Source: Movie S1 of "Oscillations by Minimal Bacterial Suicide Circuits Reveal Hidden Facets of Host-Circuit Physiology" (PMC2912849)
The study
The authors put a synthetic gene circuit, ePop, into Escherichia coli on one ColE1-origin, chloramphenicol-resistance plasmid. It has the phage φX174 gene E behind the luxI promoter; E protein inhibits MraY, an enzyme of cell wall synthesis. It also has luxI and a frame-shifted luxR under an IPTG-inducible promoter, intended for density sensing. Most of the work follows optical density of liquid cultures.

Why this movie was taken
To watch cells carrying the circuit directly on a solid surface. Strain BW25113 with ePop was placed at low density on a 1% LB agarose pad with antibiotic and inducers (1 mM IPTG, 100 ng/µL aTc as printed), under a sealed coverslip at 37°C. Filming began 1–2 h later, in a region chosen because cells were dividing. Single grey-scale panel, apparently phase contrast; no fluorescent marker is described. Images were captured at 4 per minute overnight with autofocus; many file frames are repeats, so real time per file frame is uncertain. No clock or scale bar is visible in the first and last frames.

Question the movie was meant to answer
How do individual ePop-carrying cells and their descendants grow and change over time on a solid surface?

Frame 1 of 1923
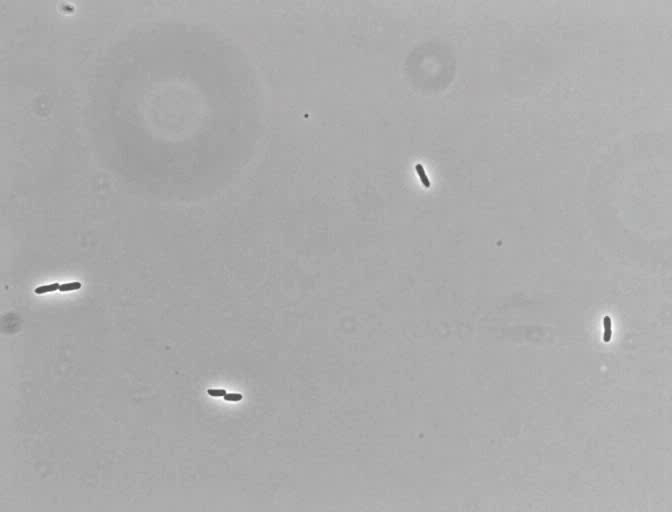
Each E. coli cell here is a rod held in shape by its peptidoglycan wall, which must be cut and extended continuously as turgor pushes outward. MraY makes lipid I, an early membrane-bound precursor of that wall. In other work, E protein blocks MraY with the host chaperone SlyD, and growing cells then fail and burst, often near the division site. In ePop, the luxI promoter drives gene E. Normally LuxR bound to the LuxI-made signal AHL would activate that promoter, but luxR is frame-shifted, so density control may be impaired and E may depend on basal transcription and plasmid copy number. The movie can test whether lysis comes with crowding or strikes individual lineages at different times.

For now the cells look healthy and are dividing. Two sister pairs still lie end to end, one pair slightly offset as if newly separated, and two rods sit alone, one with a faint mid-cell narrowing that probably marks an early septum. All are evenly phase-dark, meaning dense, intact cytoplasm, and none is bulging, filamentous or a pale ghost. Any E protein present is therefore probably below the lethal level, and so few, scattered cells should accumulate little AHL.

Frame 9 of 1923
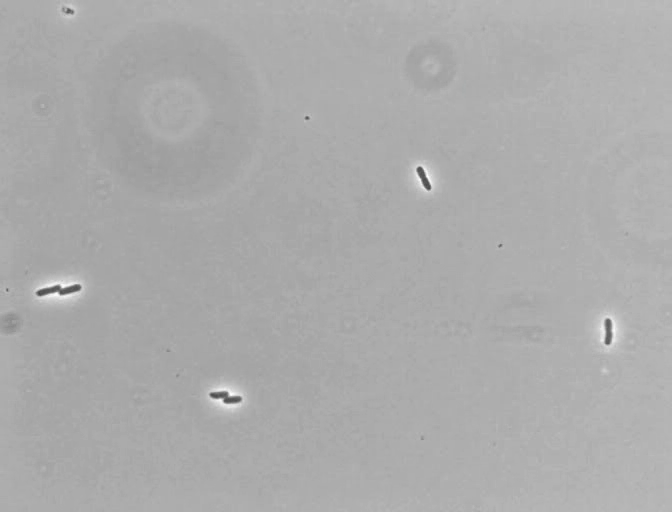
The sister cells in both pairs are sliding past one another, so their new poles now overlap side by side. The pair that first lay almost end to end has become stepped, and the already offset pair overlaps further, its combined span shortening although neither cell shrinks. Such sliding implies that the daughters are separate, or held only loosely, with their shared septal wall already split. On agar, growing E. coli sisters commonly do this: elongation pushes their touching poles together, the end-to-end line buckles, and contact with the pad and each other turns it into side-by-side packing, the first step towards a microcolony.

Of the lone rods, the one with no obvious waist before now shows a slight mid-cell narrowing, probably early constriction by the FtsZ-led division machinery. Septal wall needs lipid precursors, so MraY is probably still supplying enough. Elongation is barely measurable over this interval, and every cell remains dense and intact.

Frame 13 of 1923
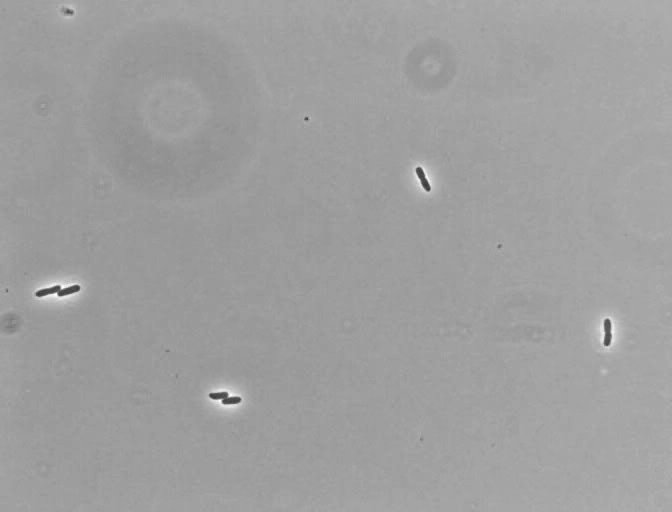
Both lone rods are now building their new poles. Each mid-cell waist has deepened into a clear notch on both sides, and the halves look like two lobes of similar length, as expected when the division ring sits at mid-cell. Beneath the notch, FtsZ-guided enzymes (FtsW and FtsI) are probably adding septal wall inward while amidases split it from the outside. Phase contrast cannot show whether the two cytoplasms are already sealed apart.

This is a useful test of the circuit. In other work, E. coli's pool of lipid-linked wall precursor is small and turns over quickly, so continued constriction suggests that MraY is still working. Division sites are also where E-induced lysis often starts, yet neither waist bulges and both cells stay dense. The sister pairs have barely changed their overlap, so their sliding has slowed or paused, with both partners still intact.

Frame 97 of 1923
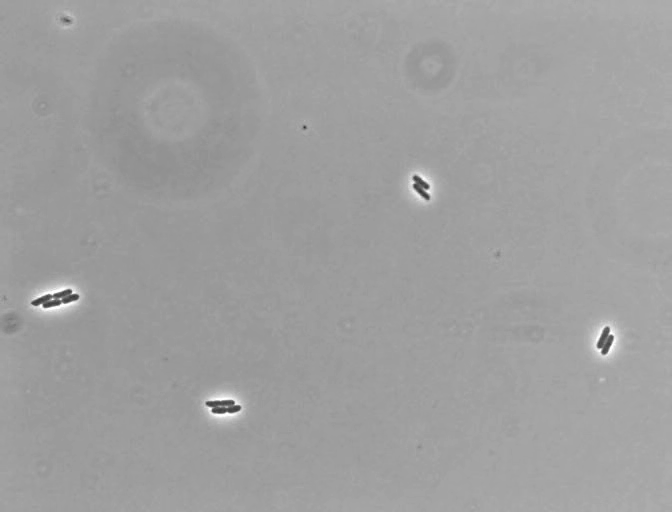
Both lone rods have finished dividing. Their daughters first bent into a shallow V at the notch, then slipped past one another and now lie nearly parallel. The bend shows the joint giving way as amidases split the last shared wall. Continued elongation against the pad's friction, plus sideways attraction between cells, probably folds the pair together.

The older sister pairs are a generation ahead. In one, both sisters divided almost together, giving four cells in two staggered files; in the other, one sister is deeply constricted and its partner only faintly waisted. Such close timing is expected of sisters born together, with small differences in birth size or growth adding scatter. These newest daughters stay end to end, probably because the neighbouring file braces them against buckling.

No cell bulges, filaments or pales, even at completed septa. Wall precursor supply has therefore sustained division in every lineage, so E activity probably remains below its lethal threshold.

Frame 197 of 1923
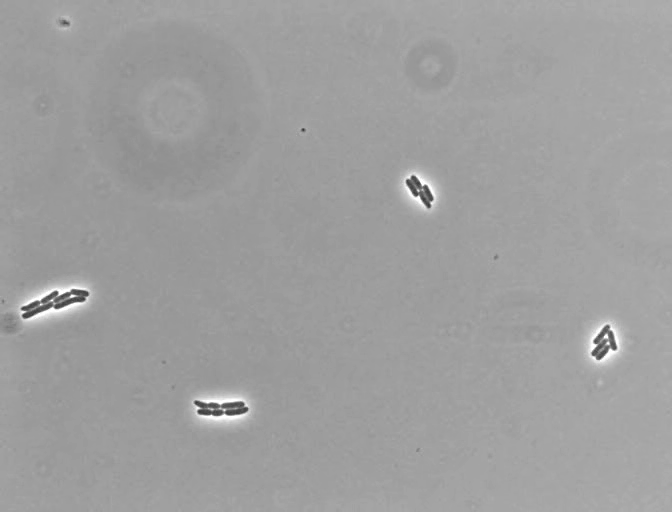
All four microcolonies have gone through roughly one more round of division, from about 11 recognisable cells to about 20, counting the most deeply notched as two. Growth is therefore still close to exponential, but the lineages are losing synchrony. In the most advanced colony, both cells of one file have divided while their cousins in the other remain long and undivided; in the neighbouring colony, one cell of each file has split or nearly split. This scatter is normal, so the long rods are probably late dividers rather than filaments showing wall stress.

The newest septa are acting as hinges. One daughter in a four-cell colony swung outward quite abruptly, and an end cell of the most advanced colony now tilts while its long neighbour curves. Elongation probably loads the files until a freshly split joint gives way, which weakens my earlier idea that a neighbouring file braces them.

Every cell remains dense, with no bulge or ghost, so E is probably still sublethal.

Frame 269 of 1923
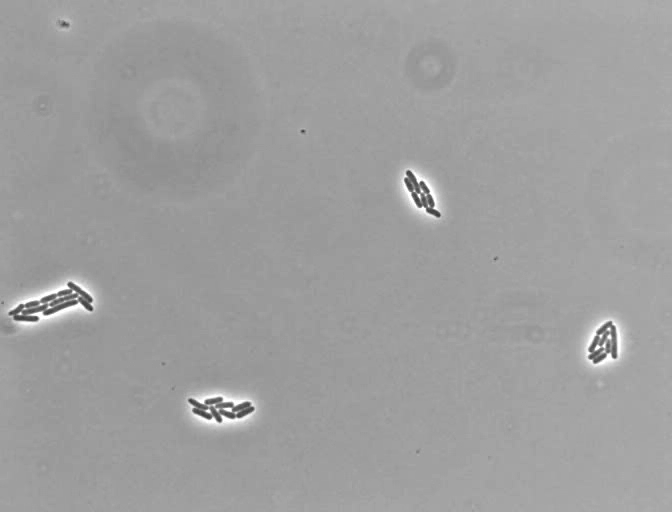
The late-dividing rods have now split, which supports reading them as late dividers rather than filaments. The two long, curved rods in the most advanced colony each cut in two, as did the longer pair in its neighbour, and the field holds about 30 cells, up from about 20. Septal wall synthesis is therefore keeping pace in nearly every lineage, and MraY is probably still supplying enough precursor.

Growth is also breaking up the orderly files. In the neighbouring colony, the short middle cells snapped outward on opposite sides between two otherwise slow periods; later, the newer daughters tilted too. Compression probably builds as cells elongate against friction, then releases when fresh pole-to-pole joints fail. End daughters of the other colonies swing out similarly, widening each cluster.

A few rods remain long, including the outer one that swung out earlier; it has kept elongating without visibly dividing. It is probably just late, but worth following. No cell has bulged, paled or vanished.

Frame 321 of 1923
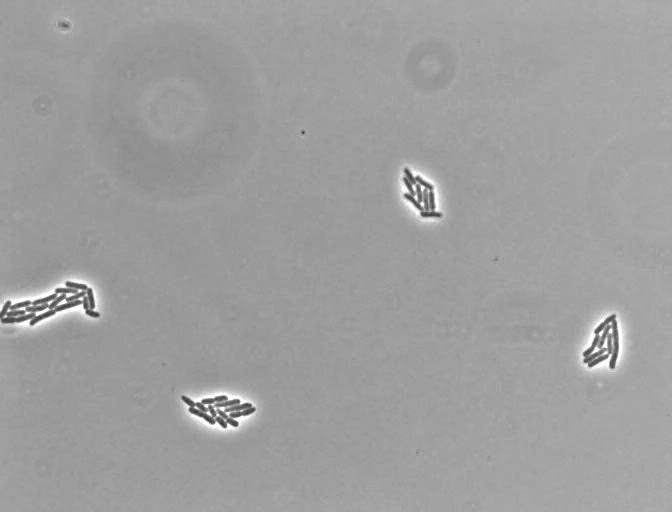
Another wave of division is passing through the microcolonies, most clearly in the largest. Both angled rods at its inner end have divided: the upper one split first and its daughters pivoted apart, then the lower one notched and its terminal daughter folded sharply outward. Late in the interval the adjoining files buckled as well, opening narrow gaps between tilted cells. Elongation probably pushes along the files until the weakest new joints yield. The lower colony has gained several notched or split rods, while the end cell of the upper colony has rotated to lie across its neighbours' poles.

The outer rod in the fourth colony is now distinctly long and gently curved, with no clear completed division. It could be a late divider or an early filament. MraY inhibition would be expected to slow wall growth everywhere, so continued elongation with dense cytoplasm argues against strong E activity. A selective septation delay, perhaps from DNA damage, is possible. I see no bulge or ghost.

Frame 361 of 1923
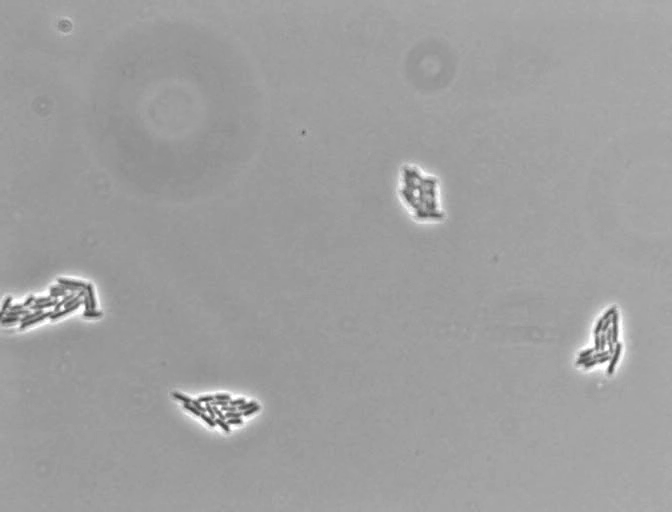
The long outer rod of the fourth colony has now divided, so the filament I was considering was most likely a late divider. It stays gently curved at first, a step appears near its middle about halfway through the interval, and at the end the outer of the two similar-length halves swings away. That implies a near-mid-cell septum had formed and its last shared wall then gave way under the push of elongation. It weakens the idea of a lasting septation block and suggests MraY still supplies enough precursor.

Division also continues in the other colonies. In the upper one the outer side rod folds into a V and central rods split in line; several rods of the lower colony and of the fourth colony's shorter arm separate into pairs. Early on, a short daughter in the lower colony folds alongside its neighbours, and the terminal cell of the largest colony turns across the pole of the rod behind it.

Cells look paler and blurred in the last frame, most of all in the upper colony, but focus shifted across the field, so this is not evidence of lysis. I see no convincing bulge or ghost.

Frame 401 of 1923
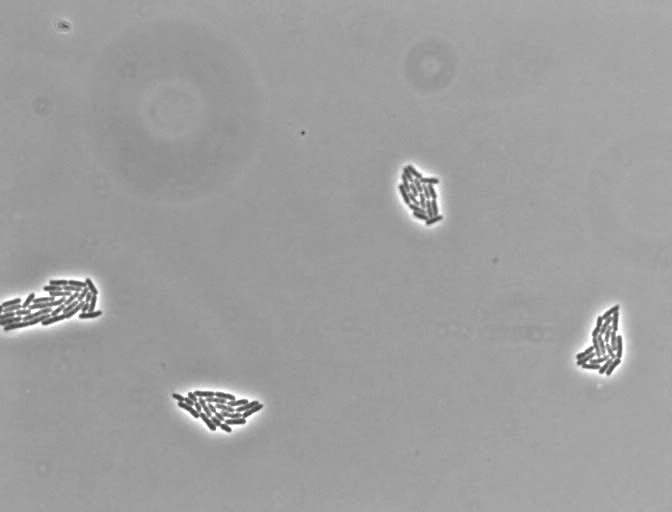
The microcolonies are still growing and dividing, but much of the new cell length now fills internal gaps instead of pushing the edges outward. In the largest colony, the long outer rod on top has split into an end-to-end pair, and the file at its inner tip held nearly straight before bending into a shallow V late in the interval, probably as a fresh septal joint yielded. The fourth colony's long outer rod has been replaced by shorter cells, and its two arms have closed towards each other. The upper colony's central pocket has filled with aligned rods. Elongating cells probably slide into such pockets because that takes less force than moving a whole file across the pad.

Cells that looked pale last time are dense and sharply outlined again, confirming a focus change. Even tightly packed cells show no bulge or ghost, so contact at this colony size is not triggering visible E-mediated lysis; local AHL may be too low, or the frame-shifted luxR may be unable to respond.

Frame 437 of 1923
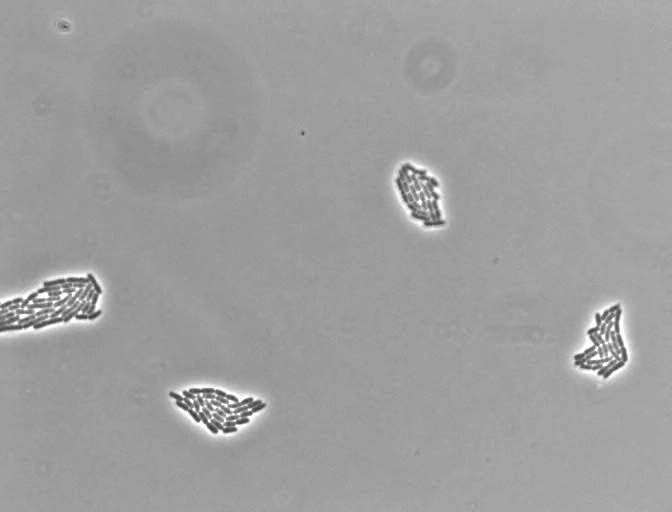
Division is now reshaping the exposed edges of the microcolonies, while their packed interiors gain cells mostly in line. At the inner end of the largest colony, the lowest rod notched, split and folded at the new joint, its outer daughter tilting up while the inner one stayed in place. The neighbouring end rod kept elongating. In the lower colony, the upper file has become an arc of shorter cells, probably because growth within a laterally supported file makes it bow rather than snap. In the upper colony, the protruding side rod has swung down towards the colony's long axis.

The fourth colony's outer flank has also become a curved, continuous file, but a pocket remains between its arms, with one rod jutting out on that side. Closure there is therefore only partial.

No cell bulges or disappears. Septation continues at both edge and interior positions, so wall precursor supply still appears adequate, and E probably remains below its lethal level.

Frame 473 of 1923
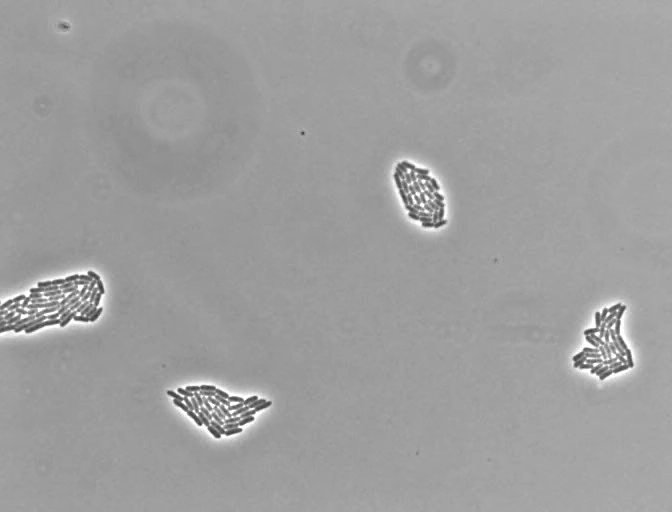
Newly finished septa are again yielding at the colony edges. The rod lying across the tip of the largest colony has divided: its middle gave way first, then its two daughters slowly folded around the packed cells behind them, rounding that end. The rod crossing the base of the upper colony has likewise become two shorter cells meeting at an angle. As the upper colony's side cells fill the indentations between them, it becomes a more compact oval.

The other two colonies stay irregular. In the lower one, a cell at the end of the upper arc has pivoted towards the projecting arm, while that arm keeps extending. The fourth colony's outer file now bends inward at mid-length and its lower corner has moved outward, so its pocket persists. Each outline probably reflects which joints failed early, with friction preserving that geometry.

All cells remain dense, without visible bulges or ghosts. Continued elongation and septation still favour adequate MraY activity.

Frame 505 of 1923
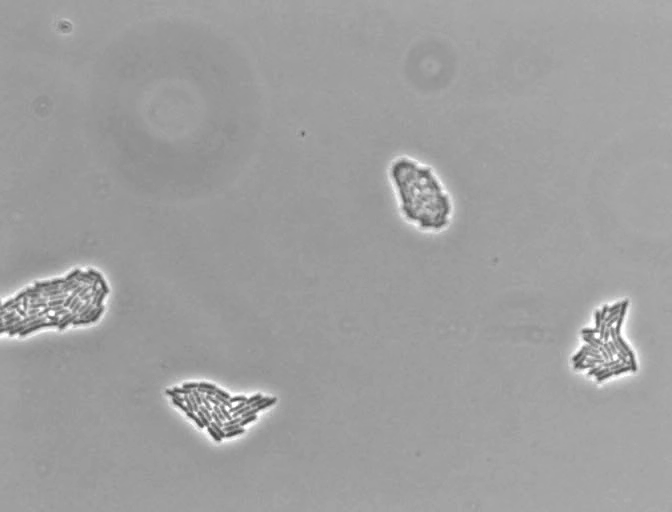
The microcolonies are still growing by elongation, but more slowly: their outlines now take about 200 file frames to double, roughly twice as long as in their fastest phase. Filling of internal gaps hides some growth, yet a similar slowdown in all four points to a shared cause, such as falling nutrients or oxygen under the sealed coverslip, or wall precursor beginning to limit elongation. In the largest colony, a rod near the inner end of the upper edge tilts outward, turning a fairly smooth flank into a stepped one; interior elongation probably pushes it out where the edge resists least. The lower colony's projecting arm lengthens slightly along its axis, so its aligned cells still transmit growth force to the tip. The fourth colony's upper arm also extends a little, while its pocket stays open.

The upper colony's cells suddenly lose their outlines, and the largest colony blurs too. They were dense and sharp just beforehand, and debris away from the colonies changes as well, so this is a focus shift and not evidence of lysis. Until then I see no bulge or ghost, so walls are still holding; cell integrity in the blurred colonies cannot be judged from this last frame.

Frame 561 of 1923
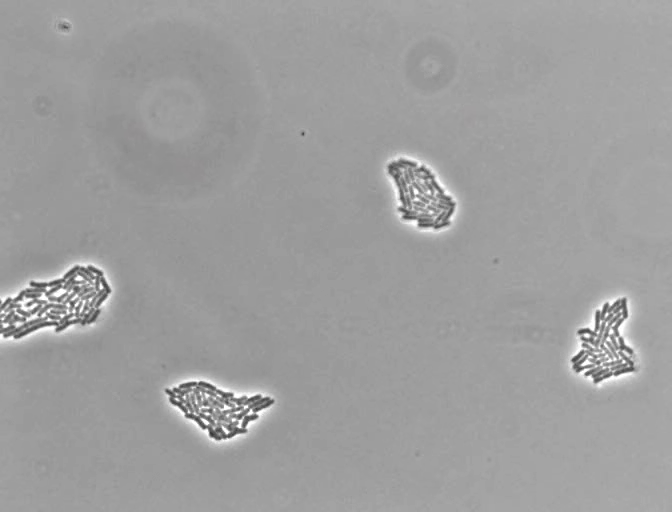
The first cells are now bursting, just as the colonies all but stop spreading. The blurred cells return dense and rod-shaped, so the focus reading was right, and little changes at first. Late in the interval, in the lower colony, a dark balloon swells beside a rod where the two arms meet and vanishes a few frames later, leaving an opening among pale, blurred cells. In the largest colony a dense flank rod disappears within four file frames and leaves a faint grainy trace in its place; the fourth colony loses a corner rod the same way. In the upper colony a flank rod pushes out a knob near mid-cell, then bends and loses its outline.

A bulge followed by sudden loss of dense cytoplasm is what turgor does where the wall fails. Beta-lactam-treated E. coli bulge and then lyse in a similar way [PMC8372035], and E-mediated lysis has been linked to cell division [PMC11126076]. E acting on MraY is therefore the likeliest cause, though nothing here reports E. Gaps widen as rods kink and files collapse into the vacated space, and the lower colony's arm draws back slightly.

Colonies of different size show this almost together, which suggests a shared clock: E build-up, AHL spreading through the pad, or falling nutrients.

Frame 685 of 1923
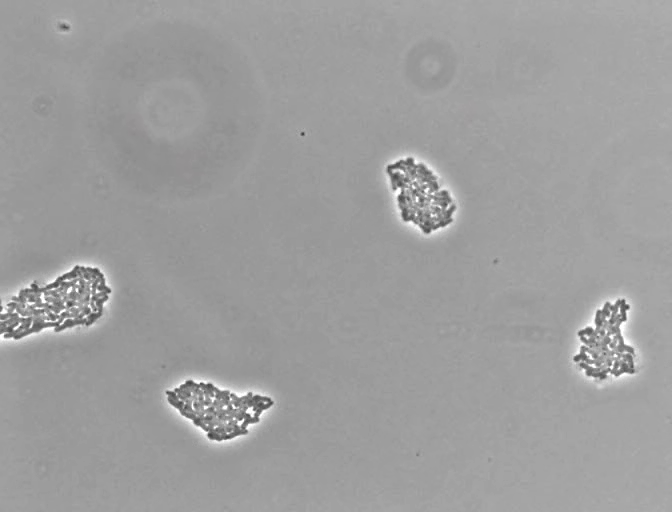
Most rods now lose their shape without visibly dividing, while single cells keep bursting. Along the lower colony's upper arc, rods that barely change length develop a dark bulge near mid-cell; similar knobs form in the largest and upper colonies, and parallel neighbours widen until the boundary between them is lost. Outlines hardly spread. The largest, lower and upper colonies change first; the fourth keeps recognisable files longer, then loses them too.

Lysis is clear where rods lie exposed. Early on, a dense rod on the upper colony's flank disappears within four file frames, notching the outline. Later a rod on the upper flank of the largest colony is replaced as quickly by a faint ghost, and cells on the lower edge of the fourth vanish at about the same time.

This pattern fits wall precursor running short: turgor pushes the envelope out where wall is being built or cut, often at the division site, and some bulges then rupture. Reductive division on entry to stationary phase would give short, separate rods, which I do not clearly see, though starvation could contribute to the arrest. In the largest colony the broad openings close into small ones as cells widen and shift into them; an opening persists in the lower colony's arm. E is the likely cause but is not reported here.

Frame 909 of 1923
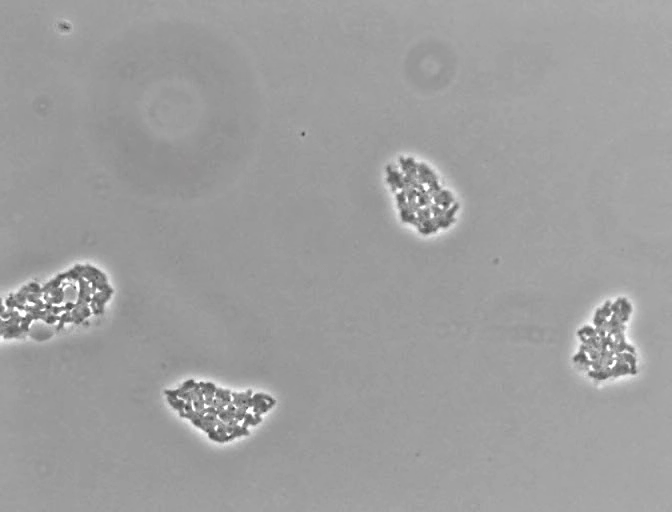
Swelling now goes furthest in the largest colony. About halfway through, a smooth, rounded, pale body forms inside an interior opening; later a larger one balloons abruptly from the lower flank, where a faint fringe came first. Both then persist. They are probably spheroplast-like: where peptidoglycan can no longer hold turgor, the membrane swells and the cytoplasm is diluted. Each is several rod-widths across, so membrane growth without wall, or fusion of membranes from several cells, is likely. Vesicles from burst cells are an alternative.

Meanwhile cells still burst one at a time. The largest colony loses dense cells from its lower flank at about the time the first pale body appears, and near the end a cell beside that body and another at the flank go the same way. The fourth colony loses part of its basal file in one step late on, leaving a grainy trace, and the lower colony a cell of its upper edge. Elsewhere the bulged rods broaden into rounded, lumpy bodies with bright gaps between them, while outlines barely spread.

All four colonies therefore show wall failure; only the large pale bodies are confined to the largest. A density switch, or gradual, leaky E accumulation with the crippled luxR, could explain the similar timing, and starvation may still contribute. Most cells remain dense, so lysis is local.

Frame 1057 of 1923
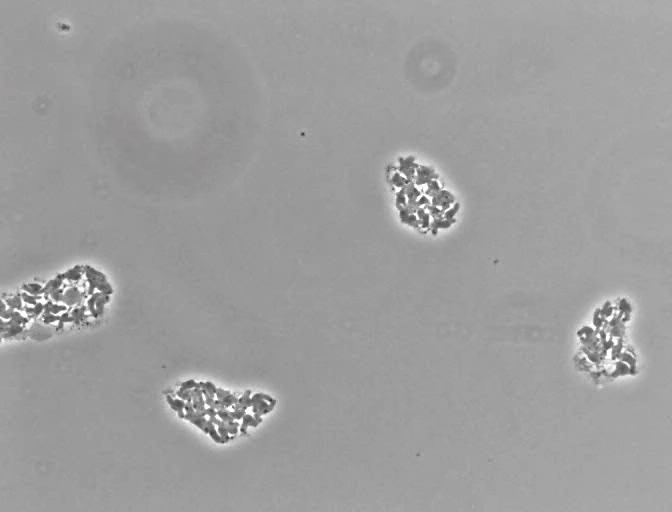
Lysis now removes whole patches of cells in several microcolonies, clearest in the fourth. A small gap near its base opens quickly and persists, then cells at the adjacent corner and along the base fade from dense to pale, grainy remnants that stay in place. Loss of cytoplasm from a ruptured envelope explains this, as expected if E-blocked MraY left weak wall under turgor. The upper colony loses density more slowly: its central gap spreads into a branching space and a corner cell pales. Focus varies, but these changes outlast it.

Outlines barely spread while gaps enlarge and the remaining bodies look darker and more compact, so cell loss together with shrinkage of survivors explains the openings. Both swollen bodies in the largest colony persist; dense cells beside the inner one disappear, and grainy fringes, probably debris, line its flank. The lower colony loses a cell near the base of its projecting arm and another at its opposite tip, but opens only modest gaps.

Such strong loss in the smaller fourth colony argues against colony size alone setting the timing. Neighbours failing together could reflect shared ancestry, local signal or local stress; dense survivors suggest uneven E levels or arrested growth.

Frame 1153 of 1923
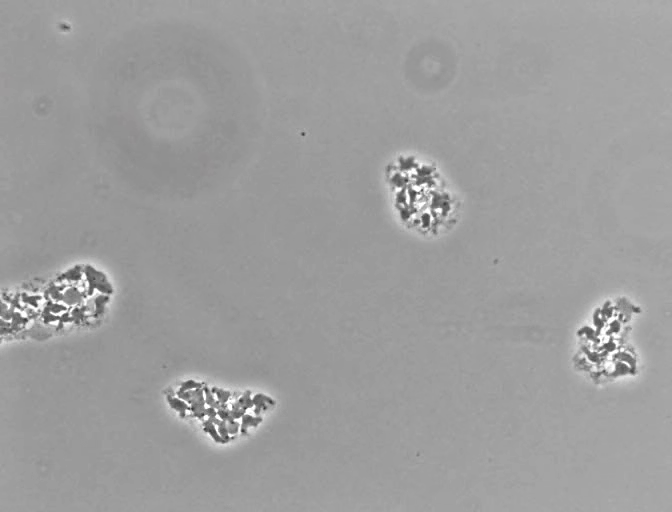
Lysis is spreading cell by cell through the microcolonies, and the upper one is now badly hit. One of its lower outer rods fades early, the next shifts and then goes within four file frames, and both leave a pale, grainy fringe that stays put; soon afterwards the central space widens and fills with similar material. Envelope rupture would release the dense cytoplasm and leave wall and membrane remnants, as expected if E-blocked MraY has left walls too weak for turgor.

In the fourth colony, the central gap widens, the tip cell is pushed outward, and a pale area on its outer flank breaks up. Near the end, dense material at the tip turns within four frames into a smooth pale body, beside a small dense remnant. A dense body can thus lose or dilute its cytoplasm at once and still keep an envelope, as a spheroplast-like cell might. The largest colony gains a pale patch near its rounded end and more grainy fringe. The lower colony loses cells from its upper edge and then along its lower flank.

Staggered failure within each colony argues against a sharp, synchronous density switch for these cells. Dense survivors may carry less E or have stopped growing, since in other work E-mediated lysis is tied to growth and division [PMC11126076].

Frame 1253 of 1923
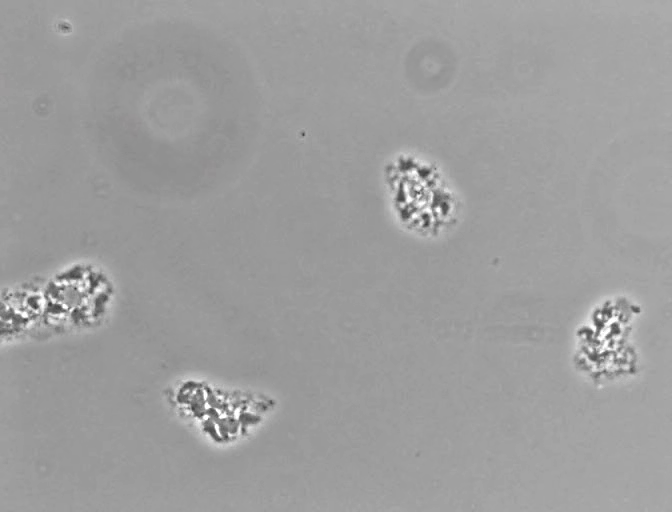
The lower colony now loses much of its dense mass, mainly from the exposed edges. The cells at the tip of its projecting arm lose their dense cytoplasm early and quickly, followed at once by cells at the opposite corner, each leaving a grainy fringe in place; later the upper flank and most of the remaining arm fade the same way, while cells in the middle and lower part stay dense. E-mediated lysis is tied to growth, so edge cells with better access to nutrients and oxygen may fail first here. A diffusible signal such as AHL should instead be strongest inside, though this colony's first burst cells were interior and the upper and fourth colonies opened central gaps, so edge failure is not a general rule.

In the fourth colony, the dense cells at the lower corner go in two abrupt steps in the first half of the interval, leaving pale, rounded remnants. The largest colony's rounded end likewise breaks up stepwise. Its interior swollen body persists, while the flank body fades almost to background, probably by diluting further or leaking, although softer focus limits that reading. No regrowth is visible.

